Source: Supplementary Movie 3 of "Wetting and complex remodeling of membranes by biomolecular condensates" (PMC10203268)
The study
The authors mix giant unilamellar vesicles (cell-sized, artificial lipid-membrane spheres) with liquid-like droplets (condensates) of glycinin, a soybean storage protein that phase separates in salt solution. They vary salinity, membrane composition and membrane tension and ask what happens when the two meet. No living cells are involved.

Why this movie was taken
It is a time course of one vesicle and condensate, filmed to follow the pair over time. The vesicle is made of the neutral lipid DOPC and the salt is 100 mM NaCl. Magenta is the membrane (in the glycinin experiments, labelled with the fluorescent lipid ATTO 647N-DOPE); cyan is the glycinin condensate (FITC-labelled protein). It is a single confocal fluorescence panel with both colours overlaid. The printed clock is hours:minutes and runs from 00:00 to 00:59 over 120 frames, so about 30 s per frame. Field of view 26.9 × 26.9 µm; scale bar 5 µm.

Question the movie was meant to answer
Do the shapes of the vesicle, the condensate and the boundary between them change over about an hour, and if so how and how fast?

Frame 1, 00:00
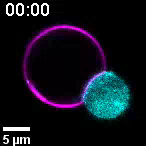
This is a minimal model of a protein condensate meeting a membrane. A fluid DOPC bilayer encloses an aqueous lumen, and outside it a glycinin droplet, formed by liquid-liquid phase separation in salt, adheres to it. With no cytoskeleton or motors, shape should follow from physical forces. Interfacial tension rounds the droplet, membrane tension and bending stiffness resist deformation, and glycinin-lipid affinity favours spreading. In related systems, the balance of these tensions at the contact line sets the contact angles, and spare membrane area lets the interface remodel. The time course asks whether this pair has settled or is still relaxing.

The droplet is already partially wetting the vesicle: it neither merely touches it at a point nor spreads over it. The membrane turns sharply at both contact points and curves inward around the droplet, which is partly engulfed yet remains outside, with no detectable glycinin in the lumen. The roughly 9 µm droplet stays nearly round and indents the 15 µm vesicle, so its surface tension is probably high enough to bend the bilayer. The contact is smooth at this resolution, with no visible folds or tubes, although smaller undulations could hide spare area. Uneven membrane-dye brightness probably reflects dye orientation relative to polarized excitation, not lipid domains.

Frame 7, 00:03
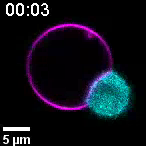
The pair is still adjusting, toward a wider contact. The glycinin droplet stays outside the vesicle and partially wetting, and the contact chord has lengthened from about 7 to 7.5 µm. The membrane beneath the droplet bows into the lumen at least as deeply as before, so the droplet gains contact without the bilayer straightening. The droplet is less round, drawn toward its vesicle side, as expected if adhesion is spreading it over the bilayer against its own surface tension. However, the vesicle section grew while the droplet section shrank and the contact blurred, so a drift in focal height may account for much of the change.

Small spots of membrane dye come and go around the free bilayer, some on its lumen side. They are probably inward buds, tubes or attached lipid, drifting in the fluid membrane; a few whitish ones may also carry glycinin. A bright patch on the free membrane away from the droplet dispersed as spots appeared there, so it was probably attached membrane material; the persistent bright poles and dim sides still fit dye orientation.

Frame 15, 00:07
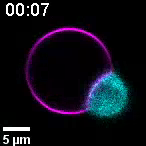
The glycinin droplet seems to go on spreading slowly over the bilayer, as if the pair is still relaxing toward its preferred contact angles. The contact chord lengthens gradually, from about 7.5 to 8-8.5 µm. The vesicle moves toward the droplet, and their centres come about half a micrometre closer. The droplet becomes more cap-like, while the membrane beneath it still bows into the lumen but along a gentler curve. The free vesicle's cross-section stays near 15.6 µm, so the focal drift suggested earlier explains this less well, although the blurred contact could still reflect a tilted interface.

Adhesion probably drives the spreading, limited by the droplet's viscosity and the available membrane area. Glycinin condensates are known to be very viscous, which fits change over minutes.

Bright membrane spots still appear at different sites and vanish between frames, consistent with mobile buds or attached lipid. A small glycinin droplet appears briefly nearby without fusing, so coalescence does not account for the wider contact.

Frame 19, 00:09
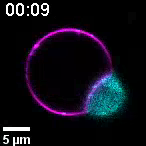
The wetting contact has nearly held its size over these two minutes, while the glycinin droplet's free surface has kept flattening slightly. The contact chord stays near 8.4 µm and the vesicle near 15.5 µm across, but the droplet leaves both contact points along straighter flanks and its underside bulges less beyond the lower one. The droplet is probably still edging toward a lower contact angle, with viscous flow reshaping its cap while the contact line moves little. At the earlier pace of roughly 0.2 µm per minute, further spreading would barely exceed the blur, so this could be slow creep rather than a stop, and slight focal drift could also reduce the cap.

The bilayer still bows smoothly into the lumen beneath the droplet. Away from the contact, dye-rich spots come and go on the vesicle's far side; the latest is a distinct bead, probably a bud or attached lipid, and gives no sign of lasting membrane remodelling.

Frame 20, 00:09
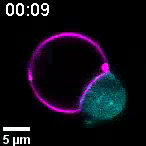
The vesicle and glycinin droplet have probably shifted or been refocused rather than reshaped. Within about 30 s the vesicle section shrinks from about 15.8 to 14.7 µm while the droplet section grows and bulges below the lower contact again. A real shrinkage of that size would cost the lumen about a fifth of its water, implausibly fast at steady salt. The interface is now crisp, as expected if it is cut more squarely.

This weakens my earlier reading of the flattening cap, which was probably largely a change of section. Spreading holds up better: the contact chord remains near 8.7 µm, against 7 µm at the start in a vesicle section of similar size, and the bilayer still bows smoothly into the lumen.

A dye-rich bead, about 1.3 µm across, now sits on the lumen side at the upper contact point. It is probably a bud, a small internal vesicle or a lipid clump, perhaps brought into view by the shift. One frame cannot show whether it is held at the contact line.

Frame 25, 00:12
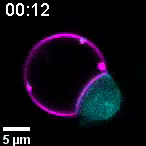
The glycinin droplet probably keeps spreading slowly over the bilayer while the pair drifts together by less than a micrometre. The contact chord lengthens gradually from about 8.7 to 9.2 µm. The droplet's free cap becomes shallower, with straighter flanks leaving the contact points, as expected if adhesion is lowering its contact angle against its own surface tension. The vesicle section also grows by about 3%, so part of the gain may be a change of section. The bilayer still bows into the lumen by a similar depth, so the droplet has gained contact without being engulfed more deeply.

The dye-rich bead stays on the lumen side near the upper contact throughout these minutes, so it is a lasting structure. It ends roughly half a micrometre farther from the contact point, which argues against rigid pinning there. Smaller spots elsewhere come and go; the whitish ones could pair lipid with a little glycinin.

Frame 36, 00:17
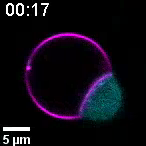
The glycinin droplet probably keeps creeping over the bilayer, but these minutes alone do not prove further spreading. The contact chord lengthens slowly from about 9.2 to 9.6 µm and the free cap becomes shallower, as adhesion working against droplet surface tension would produce. However, the vesicle section grows by a similar 4% or so and the interface looks broader, so a shifted or tilted section could account for much of this. The membrane still bows smoothly into the lumen by a little over 1 µm, so the droplet is not being engulfed further.

The dye-rich bead near the upper contact vanishes in one frame at 00:14, is back at the same place 30 s later, then is gone from 00:15, leaving a faint haze on the lumen side. That blink fits a bead moving in and out of the focal plane and argues against fusion into the bilayer. Spreading does not visibly depend on the bead. Small glycinin droplets pass nearby without visibly fusing, so coalescence still does not explain the wider contact.

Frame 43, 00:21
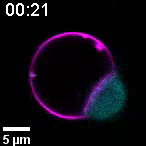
The glycinin droplet and vesicle have probably come close to a balance of tensions, because the wetting contact shows no measurable growth over these four minutes. The contact chord stays near 9.6 µm, the vesicle is about 15.5 µm across, and the bilayer still bows into the lumen by a little over 1 µm. The pair drifts together by nearly 1 µm, so the droplet stays attached without visibly reshaping. Continued creep at the recent pace of about 0.1 µm per minute would add only some 0.4 µm, which the broadened, probably tilted interface could hide.

A dye-rich bead about 1.3 µm across appears on the lumen side roughly 5-6 µm from the upper contact, is absent 30 s later, then reappears nearby. Such rapid reappearance suggests a membrane-associated bud or internal vesicle moving through the focal plane. It resembles the earlier bead, which favours loss of focus over fusion for that disappearance, although its identity is uncertain.

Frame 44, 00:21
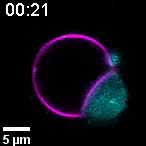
A second, much smaller glycinin droplet, about 1.5-2 µm across, has met the vesicle's outer surface just beyond the upper contact point. The bilayer beside it is straighter, perhaps 0.5 µm inside its expected arc, and overlaps glycinin signal. The small droplet is therefore probably adhering and beginning to dent the membrane, as the large one does. A narrow gap still separates the two, so they have not visibly fused. The small droplet may have drifted in, or already been attached and just come into focus, because the vesicle section also shrinks from about 15.8 to 15.3 µm and the interface sharpens.

In this crisper section the large droplet's contact chord is about 10 µm, within the blur of the 9.6 µm before, with a similar inward bow. The sharper view thus reveals no sudden spreading and leaves near-balance or slow creep equally possible. The dye-rich bead is out of view again, consistent with mobility.

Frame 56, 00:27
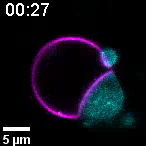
The small glycinin droplet is now clearly wetting the vesicle, and the bilayer bends into the lumen around it. Between 00:21 and 00:23 the droplet's section grows to about 3 µm and the straight membrane beside it becomes a concave pocket, which persists and deepens slightly by 00:27. The size gain is probably mostly the droplet coming into the focal plane, but the pocket supports my earlier reading of adhesion and indentation. Strong membrane-protein overlap there fits a tilted interface.

The two droplets remain unfused, with a narrow membrane ridge between their contacts. The large droplet's chord stays near 10 µm, with a similar inward bow, so its wetting has neared balance or creeps too slowly to measure. A bright inclusion inside it travels with the droplet without visibly changing place, consistent with viscous glycinin and little internal stirring. Another small droplet arrives from the bulk and lingers near the large one's free surface, also unfused. Membrane spots remain transient.

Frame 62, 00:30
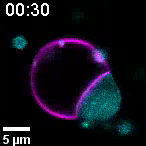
The small glycinin droplet probably slides over the vesicle and partly out of the focal plane, so its adhesion has not anchored it. Until 00:29 it is a sharp, roughly 3 µm disc cradled by a concave bilayer pocket, firmly supporting wetting and indentation. Within about 30 s it blurs, overlaps strongly with the membrane dye and lies over 1 µm farther from the large contact. About 2 µm of bilayer now separates the two and follows the vesicle's outward arc again, so the pocket was probably a local, reversible deformation carried with the droplet. A fluid bilayer allows such sliding; rotation of the pair may contribute.

The large droplet's chord (about 10.2 µm), cap and inward bow barely change, so refocusing the whole pair is an unlikely cause and its wetting looks near balance. Neither the small droplet nor another lingering by the large one's free surface visibly fuses; the membrane ridge may have kept the former apart. The large droplet's bright inclusion fades, probably leaving focus.

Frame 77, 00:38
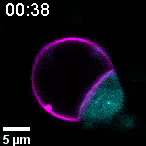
The large glycinin droplet probably goes on creeping slowly over the bilayer. Its contact chord lengthens from about 10.2 to 10.8 µm, mostly by 00:35, while the membrane's inward bow stays similar or becomes slightly shallower. The vesicle section also grows by about 4%, so these minutes alone cannot separate spreading from a shifted section. A vesicle section of about this size at 00:22 had a chord near 10 µm, though, so the gain since then is probably real, and the near-balance I suggested at 00:30 was too early. The droplet is widening its contact rather than being engulfed more deeply, as expected if adhesion is working against viscosity and membrane tension.

The small wetting droplet lingers 3.5-4.5 µm from the upper contact, without steady movement, then dims to a haze by 00:38. It probably rotated or slid out of focus; neither detachment nor fusion was seen. The bilayer there follows the vesicle's outward arc, so no lasting dent remains in this section.

A dye-rich bead comes into view on the lumen side far from the contact by 00:37, again fitting a mobile bud or internal vesicle. Another glycinin droplet stays near the large one's free surface without visibly fusing.

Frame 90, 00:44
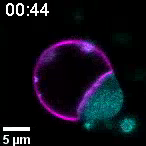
The boundary between bilayer and glycinin begins to lose its smoothness. Until about 00:38 it was one clean curve; by 00:43-00:44 its middle carries low bumps with brighter membrane dye, roughly 1.5-2 µm apart, at nearly the same places from frame to frame. A vesicle section of this size was smooth at 00:30, so a change of focus alone is an unlikely cause. The bilayer is probably gathering spare area into shallow ruffles, because adhesion favours more membrane against glycinin; glycinin condensates are known to ruffle bilayers that have excess area (PMC11926106).

The contact as a whole hardly widens: its chord stays near 10.8-10.9 µm while the vesicle section shrinks by about 4%, and the droplet's cap keeps its shape.

The small wetting droplet, or another like it, lies about 3.5 µm from the upper contact at 00:40, then about 6.3 µm away by 00:41, where it stays and brightens. This supports lateral sliding on fluid bilayer, though two droplets could give the same sequence. A fainter mixed haze grows farther around the vesicle, possibly another adhering droplet. Two small droplets near the large one's free surface sharpen into focus without visibly fusing.

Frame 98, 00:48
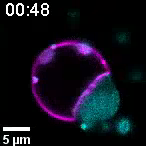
The ruffled boundary is lasting and becomes clearer. Two or three dye-rich bumps in the middle of the contact stay about 3.5 and 5 µm from the upper contact throughout these minutes and travel with the pair, so they are standing folds of the bilayer rather than thermal flicker. Very viscous glycinin would be expected to hold such folds in place. The contact does not measurably widen, with a chord close to 11 µm, so the bilayer is reshaping locally without the droplet spreading much. The pair and both satellite droplets by the free surface shift together by about 0.6 µm, which fits stage drift or bulk flow.

The earlier faint haze on the free bilayer becomes a defined patch of overlapping membrane and glycinin signal bulging lumenward. This strengthens the idea of a second adhering droplet, with its membrane pocket cut obliquely, although a lipid-protein clump would look similar. The brighter patch holds about 6.4 µm from the upper contact, with protein signal on its outer side.

A bead on the vesicle's far side vanishes and reappears up to about 3 µm away, fitting rapid sliding or several beads. The satellites remain visibly unfused.

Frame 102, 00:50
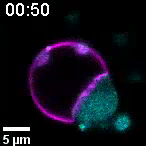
The bilayer under the large droplet is plainly uneven now: two bright bumps separated by shallow troughs sit in the middle of the contact, in the same places as at 00:48 and slightly more distinct. The contact itself keeps its extent, with a chord near 11 µm and a similar inward bow. The change is therefore one of fine shape, as expected if spare membrane area is being taken up into the interface. The whole scene, background droplets included, shifts together by about 0.4 µm, which fits stage drift or bulk flow.

On the free membrane, one mixed lipid-glycinin patch keeps its distance of about 6.4 µm from the upper contact, while the other slides about half a micrometre farther away along the vesicle, taking the bright spot at its edge with it. Rotation of the vesicle would have moved both, so the second patch and spot are probably one adhering structure drifting in fluid bilayer.

The far-side bead appears about 5 µm along the membrane within 30 s, shifts roughly a micrometre over the next minute, then vanishes. Diffusion of a loosely attached bead could achieve this, but two beads would look alike. The larger satellite droplet remains visibly unfused.

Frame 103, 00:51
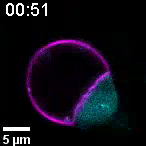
The vesicle and large glycinin droplet have probably been cut in a different plane, closer to the vesicle's equator, rather than remodelled. Within a minute at most, the vesicle section grows by about 6%, which as real swelling would add nearly a fifth to its volume. Both free satellites and the fainter background droplets vanish together, while a bright inclusion reappears inside the main droplet. The boundary is still uneven in this plane, with small steps in its upper half, so the ruffling is not confined to one section. The contact chord lengthens from about 11 to 11.5 µm, little more than the section explains. It exceeds the 10.8 µm at 00:38, when the section was nearly as large, so slow creep has probably continued.

The two mixed lipid-glycinin patches fade almost in place, leaving faint haze along an outward-curving membrane. They are probably small droplets adhering to sloping bilayer away from the equator, so their lumenward bulge at 00:48 may have been an oblique view rather than a membrane pocket. A small lipid-rich spot now sits on the lumen side beside the lower contact, perhaps also revealed by the new section.

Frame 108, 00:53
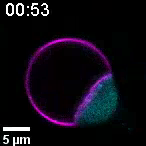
The large glycinin droplet stays attached with little measurable change in this section. Its contact chord goes from about 11.5 to 11.9 µm, but the vesicle section grows by a similar 4%, so these two minutes neither show nor exclude slow creep. The boundary is now broad, as if tilted, and its ruffles are smeared; they cannot be followed here, which does not mean that they have gone.

The action is on the free bilayer. A roughly 1.5 µm glycinin droplet with membrane dye around it appears on the outer surface, about 2.7 µm from the upper contact. It lies about 4 µm away 30 s later, then blurs to a patch about 7 µm away and disappears, probably leaving the focal plane. Such steps fit a weakly held particle diffusing over fluid membrane, with a possible push from flow. Unlike the earlier 3 µm droplet, it makes no visible pocket. Its lipid-rich rim may mean that it carries its own lipid coat, which could limit wetting, but local vesicle membrane wrapping it is also possible.

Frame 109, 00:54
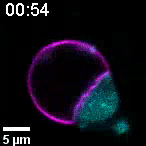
The vesicle and large glycinin droplet have probably returned to a plane farther from the vesicle's equator, and the ruffled boundary sharpens again. In a minute at most, the vesicle section falls by about 5%, which as real shrinkage would cost some 15% of its volume. Several short bright steps now line the contact, so the folds persisted while the previous plane smeared them. A roughly 2.5 µm satellite droplet reappears by the main droplet's free surface, and mixed lipid-glycinin signal returns on the free bilayer about 5 µm from the upper contact, with fainter haze farther around. This reverses the change at 00:51: these structures were out of view, not lost.

The contact chord is about 11.6 µm. At 00:38, a vesicle section of the same size had a chord of about 10.8 µm, so the droplet has probably crept a little farther, and wetting and ruffling have advanced together.

A faint glycinin signal just beyond the lower contact lies where a small satellite sat until 00:50, so it is probably that droplet, slightly out of focus, rather than a bulge of the main one.

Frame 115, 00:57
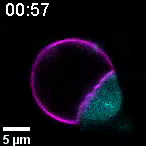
The boundary stays ruffled while the contact hardly changes in extent. Its chord holds near 11.7 µm, but the bilayer in its upper and middle parts runs in bright steps about 2 µm apart that keep their places for three minutes and travel with the pair as it drifts by about 0.7 µm. Folds this steady are not thermal fluctuations; they are more likely spare membrane area held against viscous glycinin. The bright inclusion keeping nearly the same place in the droplet fits that stiffness. The lower part of the contact is blurred and probably tilted, so its fine shape is uncertain.

The large droplet's overall wetting is therefore near balance or creeping too slowly to measure over these minutes, even though its interface is no longer a smooth cap.

The satellite droplet flickers, then fades to haze by 00:56 without visible fusion, probably leaving focus. The faint signal by the lower contact also fades, as expected for the small satellite. The mixed lipid-glycinin patch dims while staying 5-5.6 µm from the upper contact.

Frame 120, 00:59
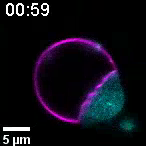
The hour ends with a partially wetting glycinin droplet whose boundary with the bilayer has become ruffled. Several bright steps about 2 µm apart interrupt the contact, sharper than at 00:57 and in much the same places, so the undulations have lasted and perhaps deepened. A smooth contact has thus given way to a folded one, probably because adhesion draws spare bilayer area into the interface.

The contact chord holds at 11.6-11.7 µm, and the pair drifts together by about 0.5 µm. At the start the chord was about 7 µm in a vesicle section of similar size, so the spreading is real overall. About three-quarters of it came in the first 35 minutes, and it then slowed without clearly stopping, as expected for adhesion-driven, viscosity-limited relaxation, although focal changes blur the exact rate.

A mixed lipid-glycinin bead flashes on the vesicle's far side, and a fainter spot there moves about 2 µm along the membrane in 30 s before vanishing, again fitting mobile attached material. The patch about 5.6 µm from the upper contact brightens in place. The satellite returns to focus near the droplet, still unfused.

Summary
A fluid DOPC bilayer and a viscous glycinin droplet are linked by adhesion. Their shapes reflect a balance between droplet surface tension, adhesion, and the bilayer's tension and stiffness, with no cytoskeleton or motors. At 00:00 the droplet, nearly round, partially wets the vesicle and indents it along a smooth contact about 7 µm across. It then spreads at a falling rate, reaching about 9 µm by 00:12, 10.2 µm by 00:30, 10.8 µm by 00:38 and 11.7 µm at the end. It becomes a cap and the contact widens without deeper engulfment. From about 00:40 the boundary itself changes: low, dye-rich bumps appear in its middle, are clear by 00:44, keep their places, and grow into several steps about 2 µm apart by 00:54-00:59. The smooth interface has become ruffled. Small droplets also wet and slide along the bilayer; one dents it until 00:29. Abrupt size changes at 00:09, 00:21, 00:51 and 00:54 were probably shifts of focal section.

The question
Yes for the droplet and the boundary; there is no convincing change in vesicle size. The droplet goes from nearly round to cap-like as its contact lengthens by about two-thirds, roughly three-quarters of that in the first 35 minutes (compare 00:00, 00:12, 00:38 and 00:59). Later spreading is slower but probably real, because vesicle sections of equal size give about 10, 10.8 and 11.6 µm at 00:22, 00:38 and 00:54. The boundary flattens first, then ruffles: one clean curve until about 00:38, faint bumps from about 00:40, and standing bumps or steps at 00:44, 00:50, 00:54 and 00:59. Ruffling thus develops over some 20 minutes, and each bump lasts for many minutes. It blurs between 00:51 and 00:53, when the plane shifts. Bump heights are near the resolution limit, so their true depth is unknown, and one focal plane and one pair cannot give exact rates or prove equilibrium.

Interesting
1. The contact ruffles late, while spreading is slowing. Adhesion probably pulls spare bilayer area into the interface once the droplet has little left to gain by widening. In related work glycinin ruffling depends on excess area and tension (PMC11926106). Companion recordings of other pairs agree: ruffles stay put over about 100 s, and micropipette suction smooths them. I am confident of the change here, less so of what sets its timing. Following tension and excess area during onset, with z-stacks, would test it.

2. Small lipid-glycinin structures move along the bilayer, and a roughly 3 µm droplet makes a pocket that later disappears. Droplets may adhere without pinning, and some may carry their own lipid. Mobility is fairly likely; a lipid coat is a guess. Fast volumetric tracking and a second lipid dye confined to the vesicle would test both.

3. Bumps hold their places for minutes, and the inclusion inside the droplet barely moves. Glycinin at this salt has a viscosity of order kPa.s (PMC10539446), which may freeze the folds on this time scale. Persistence is clear; the cause is not. Repeating the time course with a less viscous condensate of similar affinity would separate viscosity from adhesion.

